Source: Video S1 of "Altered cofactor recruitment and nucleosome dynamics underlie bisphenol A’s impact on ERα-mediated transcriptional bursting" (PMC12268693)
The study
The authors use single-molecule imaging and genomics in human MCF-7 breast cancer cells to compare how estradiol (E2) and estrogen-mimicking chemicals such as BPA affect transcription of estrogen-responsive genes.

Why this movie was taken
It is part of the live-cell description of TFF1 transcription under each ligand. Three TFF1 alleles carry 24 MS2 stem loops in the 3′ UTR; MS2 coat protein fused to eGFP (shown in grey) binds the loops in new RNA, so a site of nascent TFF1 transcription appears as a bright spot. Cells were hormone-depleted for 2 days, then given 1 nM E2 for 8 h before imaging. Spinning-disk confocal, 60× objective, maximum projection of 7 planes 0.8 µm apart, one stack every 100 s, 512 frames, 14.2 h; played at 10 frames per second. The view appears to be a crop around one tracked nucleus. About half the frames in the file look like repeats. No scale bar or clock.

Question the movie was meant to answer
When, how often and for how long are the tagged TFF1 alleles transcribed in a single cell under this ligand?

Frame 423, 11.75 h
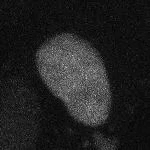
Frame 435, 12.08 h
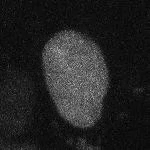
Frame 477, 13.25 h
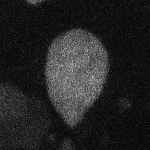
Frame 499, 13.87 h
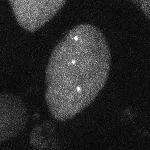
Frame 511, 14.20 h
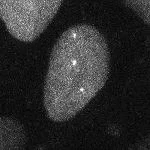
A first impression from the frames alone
Late switch from minute-scale bursts to prolonged activity at all three alleles. Frames: after 13 h of mostly brief, separate bursts, the three sites light within about 7 min (13.59, 13.62, 13.70 h). All are bright at 13.78, 13.87 and 14.20 h, with only short gaps at two of them near 14.0 h. By the notes, each allele was on in 8-11% of images before 11.8 h, 19% to 13.55 h, and about 80% at the end. Established: three copies in one nucleus share diffusible factors, and a two-state promoter with fixed rates should not change regime. Inference: a slow variable for the whole nucleus (receptor, coactivator, cell-cycle or mechanical state) may have lifted all copies into a longer active state. It happens once and is cut off by the movie's end, so chance or better detection remain possible.

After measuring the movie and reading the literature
Three copies of one gene fire together
In one breast cancer nucleus, after 13 hours of mostly separate short bursts, all three tagged copies of the TFF1 gene switched on within about seven minutes and stayed mostly on for the remaining 40 minutes of the movie; one weaker cluster of this kind is in the paper's other movie, and two cells cannot tell a shared cause from luck.

What cannot be done comes first: telling a shared cause from luck needs many unselected cells, and only two chosen cells are available. No factor that might act on the gene is imaged.

Each cell carries three tagged TFF1 copies that light up when they make RNA. In the one E2 nucleus, all three are on together in 2 of the first 488 frames. They then come on at frames 489, 490 and 493, within 6.7 min, and are on together in 16 of the last 24. Two share a gap while the third stays lit. Frames are not repeats, decoy positions stay dark, noise rises, and nuclear size and brightness do not step at the onset. The observation is real, but two copies had been busier from about frame 425, and the movie stops after 24 frames of the episode. A lasting switch is not shown.

Copies firing independently at their own earlier rates never matched it in 5,000 simulations. Independent copies with the hour-long active states that the authors fit are less strict: 0.08-1.5% of cells reach both measures, so a set of 50 cells would hold one in 4-53% of cases, 14% at a realistic activity. Both movies were chosen for display, and Figure 1C prints the three-spot moment of each.

The BPA nucleus has a weaker case: onsets at 385, 389 and 393, all three on for five frames, mostly one copy to about 438, then quiet. Alone it is weak evidence, and E2-like independent copies would give such a cluster in 12-50% of cells. Outside the cluster that nucleus fits independence exactly, and the E2 nucleus shows no significant coupling before frame 488. So any shared influence is occasional, not continuous.

Fixed cells in the paper have three or more active copies far more often than independence allows, but stable differences between cells could explain that.

The source paper prints the two moments and counts active copies, but in the figures, supplements and passages I read it treats each copy alone. The nearest study opened tagged two GREB1 copies in the same cell type: total output matched, timing did not. A later preprint on this TFF1 line reports cell states lasting days. What is left is one strong and one weak joint episode. The original TFF1 live-imaging paper was not found.

I give a shared transient change 45%, independent copies plus selection 45%, and focus or detection most of the rest. Correlating copies in the authors' full recordings would decide it.

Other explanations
1) Independent alleles, hour-scale permissive states, plus selection (about 45%). For: with the paper's E2 permissive and transitional times (about 2.4 and 1.9 h, Figure 2G) and independent copies, 0.2-2.7% of simulated cells reach the density, 0.1-4.9% the triple-frame count, and both together 0.08-1.5%; that gives at least one such cell in 2-26% of sets of 20 and 4-53% of sets of 50. The high end assumes a duty of 20%, above the 9-17% of these alleles; at 14% duty it is 6% and 14%. A BPA-sized cluster is reached in 12-50% of cells under these E2 rates, so it is weak support. Figure 1C prints the three-spot moment of each movie, which fits selection. Against: clusters in both display cells. 2) Focus, stage or shape change (about 5%): the nucleus narrows and brightens from about frame 450 and rim sharpness drifts down at the end; but no step at 489, and one allele stays bright while two vanish. No z data, so not excluded. 3) Better detection or more coat protein (<3%): noise rises; late amplitude is within the earlier range. 4) Cell-cycle or pre-mitotic state would be a form of shared cause: no marker, untested. 5) Slow RNA release would lengthen spots without aligning onsets; untested.

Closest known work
Nearest, opened: PMC5825209 (GREB1-PP7, MCF-7, two tagged alleles, 45 cells, 10 pM E2). Sister alleles correlate in total output (PCC 0.54) but not in time (PCC 0.01), and the authors infer a stable trans-acting source. Same: estrogen target, cell line, live alleles in one nucleus. Differs: there timing is independent; what is left here is 1 strong and 1 weak joint TFF1 episode lasting tens of minutes. It also weighs against a shared timing signal for estrogen genes in general. PMC12458927 (opened in passages; same TFF1-MS2 line and lab): TFF1-high cells have more active alleles and burst more often; a synchronous repressed state of all alleles is inferred from sorted cells and lasts days; no joint minute-scale episode in those passages. PMC13174303 (opened in passages; protocol): no synchrony analysis found; nuclei of changing shape are not tracked because allele identity is uncertain. PMC10847334 (abstract only): coordinated allelic bursting in reprogramming. PMC4850746 (abstract only): slowly fluctuating initiation rate of actin genes. The original TFF1-MS2 paper (from memory, Rodriguez et al. 2019) did not come up and could already report allele coupling.

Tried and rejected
Repeated frames: none. Detection gain, clipping, step in focus, area or brightness: not supported. Coupling throughout the E2 movie: triple-overlap p=0.0001 with the last 24 frames, 0.09 without, so the signal is the one episode. Coupling outside the BPA cluster: none, counts equal binomial. Joint onset alone as evidence: rejected, about 70% by chance. Slow 1 h comodulation: none. Not done: allele tracks through the whole BPA movie (round nucleus, identity uncertain); neighbour nuclei as field control (only partly in view); z-depth, cell-cycle and receptor tests (no data). My first draft gave the shared cause 55% and left out the 0.1-4.9% and 12-50% simulation results; adding them and a check lowered it to 45%.

